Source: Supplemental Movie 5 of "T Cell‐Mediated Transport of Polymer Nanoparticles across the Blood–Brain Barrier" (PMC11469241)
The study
The authors attach 200 nm PEG-modified polystyrene nanoparticles to the surface of activated mouse effector/memory CD4+ T cells and test how these cells behave at the blood–brain barrier, in culture and in mice.

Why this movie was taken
It appears to belong to a set of live-imaging examples of single T cells interacting with a TNF-α-stimulated monolayer of primary mouse brain microvascular endothelial cells under flow. Which example this file is, and whether its T cells carry nanoparticles or are unmodified controls, is unsure. Cells are imaged by transmitted light (differential interference contrast, grey); nanoparticles, if present, are green (BODIPY, epifluorescence). Single panel; the white arrow gives the flow direction (right to left). In the assay, T cells first settle for 5 min at low shear (0.2 dyne/cm²), then flow rises to 1.5 dyne/cm². The printed clock (min:sec) runs from 00:00 to 30:00, one frame every 10 s. Scale bar 30 µm.

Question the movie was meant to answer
How does a T cell behave on the endothelial monolayer under flow over time, and, if nanoparticles are present, where are they?

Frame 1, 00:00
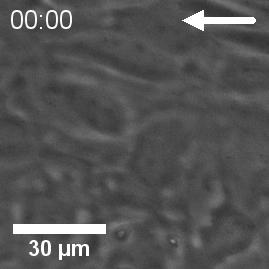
The floor of this chamber is a monolayer of primary mouse brain microvascular endothelial cells, standing in for the vessel-wall side of the blood–brain barrier. These cells are thin and spread, and neighbours normally seal to each other through tight junctions. TNF-α makes them display adhesion molecules such as ICAM-1 and VCAM-1. In other work, activated CD4+ T cells bind these through the integrins LFA-1 and α4β1, arrest against shear, polarize and crawl, often against the flow on ICAM-1, before crossing between or through endothelial cells. The experiment asks whether a T cell does this here and, if it carries nanoparticles, whether they stay with it.

At 00:00 the endothelium appears to be without a T cell: I find no compact, refractile body of roughly 10 µm that I could confidently call one. The endothelial cells lie flat and overlapping, with long, low ridges that are probably cell margins or thickened cell bodies, and no obvious gap opens between them. Elsewhere their surface is more granular, with small refractile bodies that are probably vesicles or attached debris. No nanoparticle fluorescence is detectable, which fits an absent carrier but cannot tell us whether the T cells were loaded.

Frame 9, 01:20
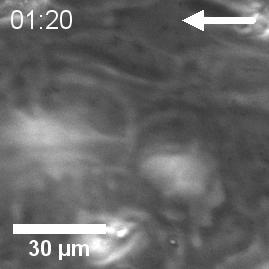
T cells are now entering the chamber and passing over the endothelium, most without binding. This fits the low-shear settling phase: gravity brings the cells down while the flow carries them along. Bright, rounded bodies appear and are gone by the next images. Even at 0.2 dyne/cm², a free cell near the wall should cross this roughly 85 µm field in about a second or two, so at 10 s intervals successive bodies are probably different cells. The two broad, hazy ones at 01:20 are probably still above the monolayer, out of focus. The sharper one over the granular endothelium lies closer to the surface, but its attachment is untested.

The best candidate for arrest is a refractile cell at the upstream edge, nearly in place since 00:50. If it is bound, LFA-1 and α4β1 engaging ICAM-1 and VCAM-1 probably hold it. The endothelial ridges have not moved, and no nanoparticle signal is evident.

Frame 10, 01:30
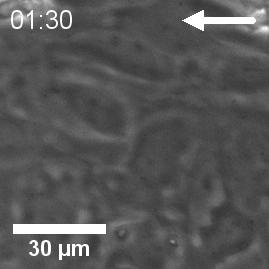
The T cells that were over the monolayer at 01:20 have moved on without arresting. Both hazy cells are gone, as expected for cells drifting above the surface. The sharper one over the granular endothelium has left too, so being close to the wall was not enough to hold it. Capture needs selectin or α4β1 bonds to form faster than drag breaks them, and firm arrest needs integrins switched to high affinity. That cell probably never made enough bonds, or was still slightly above the surface.

The ring-like body of about 4 µm exposed where it had been was already in the same place at 00:00, before any T cell arrived. It is therefore an endothelial vesicle or attached debris, and the passing T cell left nothing behind. The endothelial ridges are unchanged and no gap marks the cells' passage.

At the upstream edge, the refractile candidate persists with a changed outline, which keeps arrest possible, though the edge cuts it off. Nanoparticle signal is still not detectable.

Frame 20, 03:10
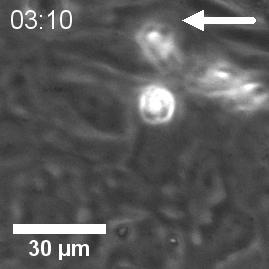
More T cells are now reaching the endothelium, but until 03:10 none of those crossing the middle of the monolayer has stayed. A rounded cell at 02:20 had gone by 02:30, and the cells seen at 02:50 do not match those at 03:10 in position or form. Supply by settling therefore seems to be rising faster than capture.

At 03:10 one T cell stands out: round, about 11 µm across and sharply focused beside an endothelial margin. It is probably at the surface and slow or newly tethered, before the spreading and polarization that usually follow integrin activation. One image cannot show arrest. Its neighbours are blurred, two of them drawn out roughly along the flow, which suits cells drifting during exposure or lying out of focus.

The refractile candidate at the upstream edge dimmed gradually in place between 01:30 and 02:40. A cell torn off by drag would vanish between two images, so this one was probably bound for more than a minute and then flattened or crept out of the field. The endothelial margins still visible keep their layout, and no nanoparticle signal is evident.

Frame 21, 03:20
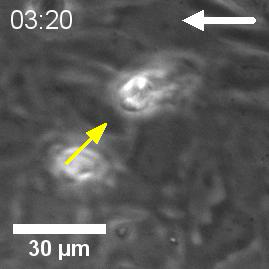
A T cell has now probably been captured on the endothelium: the authors' new arrow, which appears to mark the cell they will follow, points to a sharply outlined body of about 10 µm beside the endothelial ridges. The round cell from 03:10 has left its position, so it was not firmly arrested there. The marked cell lies about 8 µm away, mostly downstream. If it is the same cell, it averaged under 1 µm/s, far slower than free drift, which would fit rolling or brief tethering on weak α4β1–VCAM-1 or selectin bonds. A newly landed cell is equally possible at this sampling rate.

The hazy fan on its upstream side is too broad for a membrane tether and is more likely another T cell passing above, so it is not evidence of spreading. The other 03:10 cells are gone from their places, and a blurred cell now lies downstream, probably drifting. The endothelial layout is unchanged, and no nanoparticle signal is evident.

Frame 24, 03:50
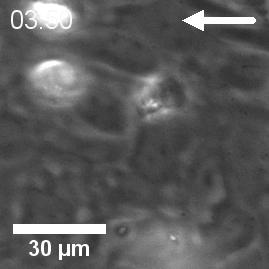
The marked T cell has arrested and is now flattening onto the endothelium. It stays through the 30 s interval while other T cells come and go, far longer than a drifting cell could remain. Its body tapers upstream by 03:30. By 03:50 it has lost much of its bright, rounded profile and shows a granular rear with a broad, darker region on the upstream side, probably a lamella. The granular part has shifted roughly 5 µm against the flow, which drag cannot explain. LFA-1 and α4β1 are probably anchoring the cell while actin polymerization pushes the front forward, though reshaping and true crawling are not yet separable. The dark region could also be an early protrusion beneath the endothelium, but no opening is resolved.

The 03:20 fan may have included part of this cell's front, not only a passing T cell. The surrounding endothelial margins are stable, and no nanoparticle signal is evident.

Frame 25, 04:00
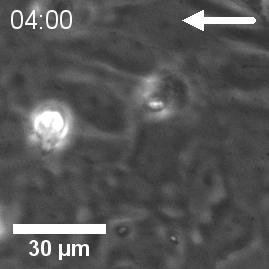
The marked T cell is still spreading on the endothelium and holding its place. Its dark upstream region has become rounder, and its front edge has moved about 1 µm or less against the flow, too little to call crawling. The granular rear has drawn together into one small, bright body about 5 µm wide, probably because actomyosin is pulling the rear in while the integrin-anchored front stays flat. In other work, a T cell passing beneath endothelium also turns from bright to dark, so the bright body could be the part still above the monolayer. Spreading is likelier within a minute of arrest, and no pore or gap is resolved.

The two downstream T cells from 03:50 have gone. A sharply focused cell with an irregular, ruffled or blebbed margin now lies about 16 µm away, mostly across the flow, so it is probably a new arrival near the surface; its arrest is untested. Endothelial margins are unchanged, and no nanoparticle signal is evident.

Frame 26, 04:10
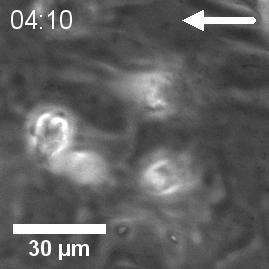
A second T cell is probably being captured on the endothelium. The ruffled cell first seen at 04:00 is still in place 10 s later, within about 2 µm, which a freely drifting cell could not manage. Its bright centre has opened into a curved rim around a duller, granular interior, and its outline looks slightly broader. Early flattening as LFA-1 and α4β1 engage the endothelium would explain this, but so could the cell turning or shifting in focus.

The marked T cell also remains attached: its bright, granular rear has barely moved, although its compact body has become irregular. The dark upstream region is no longer distinct, and a haze drawn out along the flow covers part of the cell. Another T cell passing above is likelier than sudden loss of the lamella, but retraction is possible.

Two more T cells have arrived, one hazy and touching the second cell, the other sharper and nearer the surface; neither has been shown to bind. The visible endothelial margins are stable, and no nanoparticle signal is evident.

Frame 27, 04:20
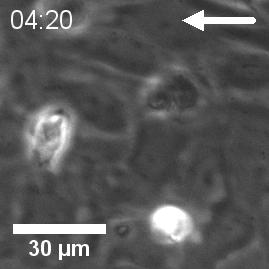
The marked T cell has flattened fully onto the endothelium and now lies as a dark, granular body about 16 µm along the flow and 11 µm across, with only a thin bright border. The haze has gone and the dark upstream region is visible again, so the 04:10 haze was a passing T cell and the front had not retracted. The bright rear has also dimmed into a small granular lobe, leaving little rounded height for flow to push on. LFA-1 and α4β1 adhesion with actin-driven spreading probably explain this, but a cell slipping beneath the endothelium would also look dark, and no pore is resolved.

The second T cell has held for 20 s, making its arrest likelier. It now tapers across the flow, perhaps polarizing, though the departed hazy neighbour had covered that end. The sharper 04:10 cell has left its place, and a rounded, highly refractile T cell, probably a new arrival, sits about 15 µm away with its binding untested. No nanoparticle signal is evident.

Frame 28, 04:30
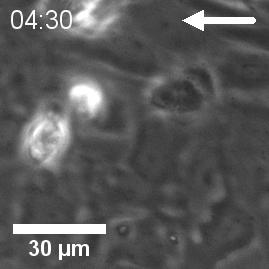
The marked T cell is pushing a new front against the flow. A dark crescent, only a faint line at 04:20, now lies ahead of its main body and carries the front about 5 µm beyond the body's earlier edge. The body's own front has advanced 2–3 µm, and the rear less than 2 µm. Drag cannot do this, so actin polymerization is probably driving a thin lamella forward while LFA-1 and α4β1 hold the body. The granular rear lobe has merged into a single dark oval. This is extension more than whole-cell crawling so far. The bright seam between body and crescent could be a membrane fold, or an endothelial edge with the front probing beneath it, but no pore is resolved.

The second T cell has held for 30 s, so arrest is likely, but its taper has weakened and polarization is not supported. The refractile T cell from 04:20 left without binding, exposing unbroken endothelium. Another rounded cell beside the second, and a hazy one farther across the flow, remain untested. No nanoparticle signal is evident.

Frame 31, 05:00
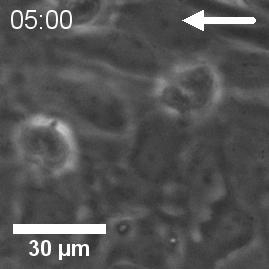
The second T cell has now committed to the endothelium and spread over it. Within about 20 s its tall, refractile body opened from the centre outward into a dark, granular disc about 15 µm across, ringed by a bright border. LFA-1 and α4β1 are probably spreading contact in all directions while actin flattens the cell; its near-circular outline shows no clear front yet. The hazy T cell farther across the flow stayed and darkened similarly, so it was probably landing too, though the edge cuts it off.

The marked T cell has completed a small step upstream: its front held while its rear drew in about 3 µm, probably by actomyosin contraction. Its crescent and body had merged by 04:40, favouring a membrane fold over a fixed endothelial edge. The dark cell remains visible, but crossing is not shown.

The rounded cell beside the second left without binding, as did later passers-by. No attached cell has been swept away, although this cannot show that shear has risen. No nanoparticle signal is evident.

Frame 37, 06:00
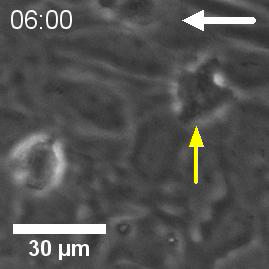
The marked T cell is sending out lobes that probably probe the endothelium and may reach beneath it. From 05:30, when the authors' arrow returns, two dark lobes extend upstream around a small bright body. By 06:00 they have broadened into one angular, dark sheet, and the cell lies about 5 µm farther against the flow. The bright border is lost around the lobes but remains along the downstream side and one flank, so much of the cell is still on the surface and diapedesis is not established. The bright body, about 4 µm wide, could be a thick part standing above thin lobes, or a bleb or fold. In other work on the same endothelium, CD4 T cells push many protrusions into and across it before committing their nucleus (PMC8121105). No pore is resolved.

The second T cell has polarized and crawled about 6 µm, mostly across the flow. Its trailing rim keeps a small dark knob, perhaps a uropod, and it remains bright-bordered, so probably above the monolayer. The partly visible third T cell advanced roughly 15 µm upstream.

No drifting T cells appear, which fits the scheduled shear rise clearing unbound cells while integrins hold these three. Nanoparticle signal remains undetectable.

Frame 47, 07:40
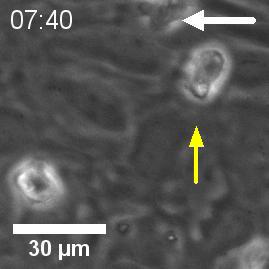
The marked T cell has pulled back its upstream lobes and returned to a compact, refractile form, so the probing at 06:00 did not lead to crossing. It first kept reaching upstream, with a pointed dark lobe at 06:20–06:30. From 06:50 the sheet shrank and a bright border began to close around it. By 07:40 a halo surrounds an oval cell lying about 6 µm across the flow from its 06:00 position, its front several micrometres back from its furthest reach. Actomyosin contraction probably withdrew the lobes after they found no permissive site. One small part has not followed: a dark, rounded knob on the downstream side is distinct from 07:10 and stays at the same site, though faint by 07:40, while the body changes shape beside it. It is probably a lobe still anchored on or beneath the endothelium.

The second T cell crawled another 6–7 µm across the flow, also becoming brighter and more compact, probably taller and still above the endothelium. The third remains attached at the field's edge. Another, probably a T cell, entered at the upstream edge by 06:50 and has stayed. Integrins evidently hold these cells through reshaping. No nanoparticle signal is evident.

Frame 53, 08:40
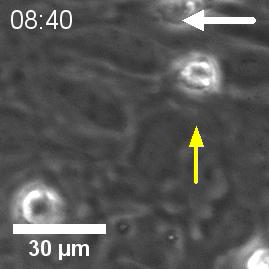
The marked T cell keeps one protrusion at a fixed place while its body rounds up beside it. The dark, rounded lobe on its downstream side, roughly 4 µm wide, becomes clear again from 07:50 and lies within about 1.5 µm of where the knob appeared at 07:10. It is still distinct at 08:10, turns granular at 08:20 and is gone by 08:30. A bleb pushed out by cortical contraction is possible, but a site held for a minute while the body reshaped makes an anchored probe into or under the endothelium somewhat likelier. The body meanwhile becomes bright and nearly round, shifting only about 2 µm downstream, so it is now taller, with less contact. With the lobe withdrawn, no crossing is established yet.

The second T cell is more motile: it elongates at 07:50–08:00, then rounds again after crawling about 7 µm, mostly across the flow. Its bright trailing rim and darker front suggest a contractile rear behind an actin-driven lamella, still above the monolayer. The hazy body at the upstream edge brightens from 08:10, either rounding up or joined by another T cell. Endothelial margins hold, and no nanoparticle signal is evident.

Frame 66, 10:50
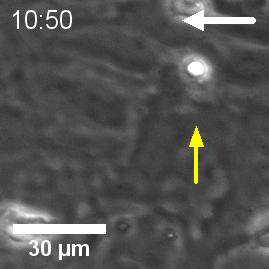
The marked T cell has probably begun diapedesis, on better evidence than the lobes at 06:00 gave. From 08:40 to 09:40 its bright body loses about a quarter of its area while staying within about 2 µm, and by 10:50 more than half is gone. By 10:30 a dark area with a faint, broken border has appeared in the endothelium around its downstream side and across the flow, covering the place where the dark lobe sat until 08:10. At 10:50 the bright body is a knob with a core only about 6 µm wide. The cell is too compact for simple rounding at constant volume, so cytoplasm is probably moving through a narrow opening and spreading as an actin-driven sheet beneath the endothelium. A flat lamella on top, or endothelial remodelling around the cell, remains possible; no pore is resolved.

The second T cell extends downstream from 09:20 and flattens into an elongated form partly cut off by the field's edge, so polarized spreading is likely. The cell at the upstream edge loses its refractile form after 09:40 and spreads into a dark, thin-bordered shape. The third stays attached. No nanoparticle fluorescence is evident.

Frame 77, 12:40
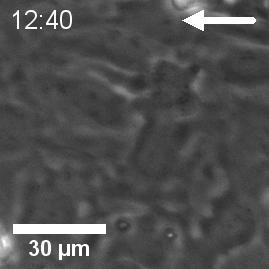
The marked T cell has very probably completed diapedesis, its rear being drawn through the endothelium at one fixed site. Its bright knob stays within about 1.5 µm of the same spot while shrinking from a core about 6 µm wide at 10:50 to a small bead by 11:40, then turns into a dark dot of about 3–4 µm by 12:20 that barely shows at 12:40. Meanwhile a dark, granular sheet spreads downstream to roughly 16 µm, with no bright halo. Such coupled loss and gain fits cytoplasm passing through a narrow pore, probably squeezed by actomyosin behind while actin spreads the front below. Rounding or detachment cannot explain it. The authors' arrow, on since 05:30, is gone at 12:40, as expected if it marked probing and crossing.

Endothelial ridges beside the sheet brighten and shift, probably because the T cell lifts or pushes them. The pore itself is unresolved, so a junctional or transcellular route remains open.

The second T cell has mostly moved out of the field downstream, and the spread cell at the upstream edge is no longer recognizable. The third persists. No nanoparticle signal appears on either the knob or the sheet.

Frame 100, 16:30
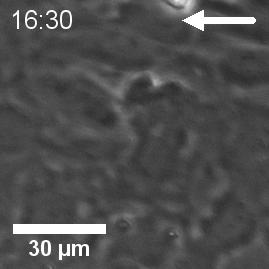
The marked T cell is probably now moving beneath the endothelium and reshaping as it goes. Its dark, granular sheet first extends downstream, reaching about 25 µm along the flow by 13:20, then narrows across the flow from roughly 17 to 8 µm by 14:00. Its upstream end, near the crossing site, also withdraws about 9 µm between 13:40 and 14:20, so actomyosin is probably pulling in the sides and the last rear adhesions. A new dark edge then reaches back upstream from about 14:50. By 15:10–15:20 it forms two arched lobes around a bright notch, and it keeps this form to 16:30. These may be actin-driven fronts dividing around an endothelial adhesion or fold; in other work, T cells under endothelium crawl through the gaps between its focal adhesions (PMC5810271).

The nearby endothelial ridges join and bend into a V, as expected if a cell underneath lifts or pushes them. The refractile halo never returns, unlike the third T cell's, which supports the completed crossing. Because the T cell's outline merges with the monolayer, some of the lobes could instead be endothelial lamellae rearranging after its passage.

The second T cell has left the field. Endothelium farther away is stable, and no nanoparticle signal is evident.

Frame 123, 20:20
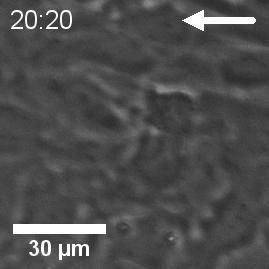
The marked T cell is drawing itself together and shifting slowly against the flow, probably still beneath the endothelium. Its two arched lobes merge as the bright notch flattens by 18:20. The downstream lobe then withdraws while the upstream end barely advances, leaving by 20:20 a dark, granular patch about 15 µm long with one nearly straight bright edge. The downstream side has retreated roughly 7 µm, about 2 µm/min, so this is mostly rear contraction, probably by actomyosin, with little new front. By 19:40 a narrow dark process links the body to the endothelial V, and at 20:20 a small dark spot remains there, perhaps a tail releasing its last adhesions.

The V loosens as the cell withdraws, supporting the idea that the T cell was deforming it, though endothelial lamellae closing behind it could contribute. No refractile halo returns.

The third T cell loses its bright profile at the field's edge between 17:10 and 18:20, having either moved out or flattened. No nanoparticle signal is evident.

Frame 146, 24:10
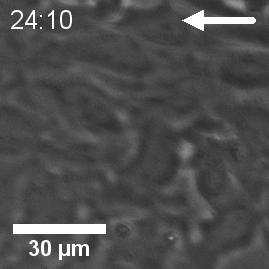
The marked T cell has repolarized and is now migrating faster, mostly across the flow and somewhat upstream, probably still beneath the endothelium. After the contraction up to 20:20, a new dark extension emerges on its far side by 21:40. It lengthens through 22:20–22:50 while the old straight-edged end stays nearly in place. By 23:30 the cell is about 28 µm long, with a rounded leading lobe roughly 20 µm beyond the earlier margin. The rear then releases, moving about 10 µm by 24:10. Front extension before rear retraction suggests actin-driven protrusion, then actomyosin contraction and adhesion release.

Endothelial ridges rise in a U around the lobe and become branched by 24:10, while those it has left flatten, supporting a T cell pushing from below. The bright body beside it, about 5 µm wide, is probably an endothelial fold, though a T cell bleb is possible. Independent endothelial remodelling explains this travelling pattern less well, but the outline at 24:10 is hard to separate from the monolayer. No nanoparticle signal is evident.

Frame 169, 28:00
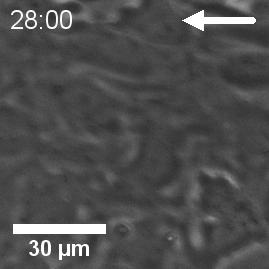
The marked T cell keeps migrating across the flow, probably beneath the endothelium, in a slow-then-fast cycle. From 24:50 its granular body lies along a nearly straight endothelial ridge, perhaps a margin that guides or confines it, and by 25:30 it has narrowed behind into a pointed tail. The tail holds until 26:40, then shortens by about 6 µm by 27:20, while the front broadens into a fan and pushes roughly 5 µm past its earlier margin. Actin polymerization probably drives the front as actomyosin and adhesion release free the rear. By 28:00 an arched bright rim about 11 µm long borders the rear, probably endothelium lifted over the thicker end, or the T cell's own contracted edge.

The ridge bends and partly fades as the cell pushes past at 26:40–27:20, then largely re-forms by 28:00, suggesting reversible deformation rather than lasting damage. The bright body at 24:10 merged into this ridge, favouring an endothelial fold. The front is indistinct at 28:00, and no nanoparticle signal is evident.

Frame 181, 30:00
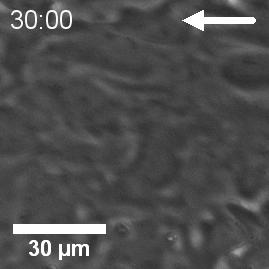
The marked T cell ends the movie pulling its rear forward and migrating across the flow and upstream, probably still beneath the endothelium. Its arched rear moves about 13 µm in 2 min, slightly faster in the first minute, and narrows by 29:00 from a broad granular body to a dark wedge. Actomyosin contraction with adhesion release probably drives this. The front is not clearly resolved, so matching advance is inferred.

The bright rim travels with the rear, and much of the ridge beside it fades by 29:00. That stretch was therefore probably endothelium raised by the T cell or the cell's own edge, rather than the fixed guiding margin I suggested at 28:00. A branched fold forms upstream by 29:40–30:00, while the vacated endothelium looks flat and without an obvious gap. A curved border also appears far downstream; endothelial remodelling or another hidden cell could explain it.

No T cell carried a nanoparticle signal at any time. In companion recordings from the same study, loaded T cells show bright particle clusters that are easy to see, so these cells are very probably unmodified controls, unless fluorescence was not recorded here.

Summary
Inflamed brain endothelium captures passing T cells, which then use adhesion and cytoskeletal force to crawl and cross. From 00:50 to about 05:00 T cells settled over the monolayer and most left without binding. The marked T cell arrested by 03:20–03:50, flattened and advanced against the flow. Arrest probably used LFA-1 and α4β1 on ICAM-1 and VCAM-1; crawling against flow on this endothelium depends on ICAM-1 and ICAM-2 (PMC8121105). Two others also stayed bound: one spread by 05:00, then crawled across the flow and left the field without visibly crossing.

The marked cell pushed out dark lobes at 05:30–06:30, withdrew most of them and was compact by 07:40, but kept one dark lobe at a fixed site from 07:10 to 08:10. Between 08:40 and 12:40 its bright body shrank to a bead at one site and vanished, while a dark sheet spread beside it: very probable diapedesis. It then probably migrated beneath the endothelium to 30:00, alternating front extension and rear contraction, while endothelial ridges rose and flattened along its path and no lasting gap appeared.

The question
The movie largely answers how the T cell behaves. It clearly shows arrest (03:20–03:50), spreading and crawling under flow (04:20–06:00), and continued attachment of the marked cell while it changes shape. The disappearance of its refractile body (10:50–12:40), with a dark sheet growing beside it, strongly supports crossing, and the later travelling ridges fit migration underneath. Transmitted light cannot prove the cell's depth, resolve a pore or separate junctional from transcellular passage, and tracking is uncertain at 24:10 and after 28:00.

No nanoparticle signal appears on any T cell. Two companion recordings show loaded T cells with bright clusters, one of them on a cell that shrinks away and leaves a dark sheet in much the same way. This movie is therefore very probably the unmodified control, unless fluorescence was not recorded, and says nothing about nanoparticle retention.

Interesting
First, the marked T cell extended lobes, withdrew them, held one at a fixed site for a minute, then probably crossed about 6 µm upstream of it, spreading its dark sheet over that site. It may test sites until one permits passage; CD4 T cells are known to push many protrusions into and across this endothelium first (PMC8121105). I am moderately sure of the sequence, less sure that the lobes reached beneath. Confocal imaging of labelled T-cell membrane with VE-cadherin or claudin-5 reporters would test this and show the route.

Second, after probable crossing, the cell moved slowly for minutes, then in bursts, mostly across the flow and somewhat upstream. Shielded from shear, it may be guided by endothelial focal adhesions, which confine and steer T cells in this space (PMC5810271). I am moderately sure of the cycles, unsure of the guidance. Reversing the flow after crossing, and imaging focal adhesions with the T cell, would separate these cues.

Third, endothelial ridges rose around the moving cell and flattened behind it, suggesting a compliant layer that recovers without a lasting gap. This is probable, but independent remodelling is possible. Endothelial membrane and actin reporters, with a permeability tracer, would test deformation and sealing.

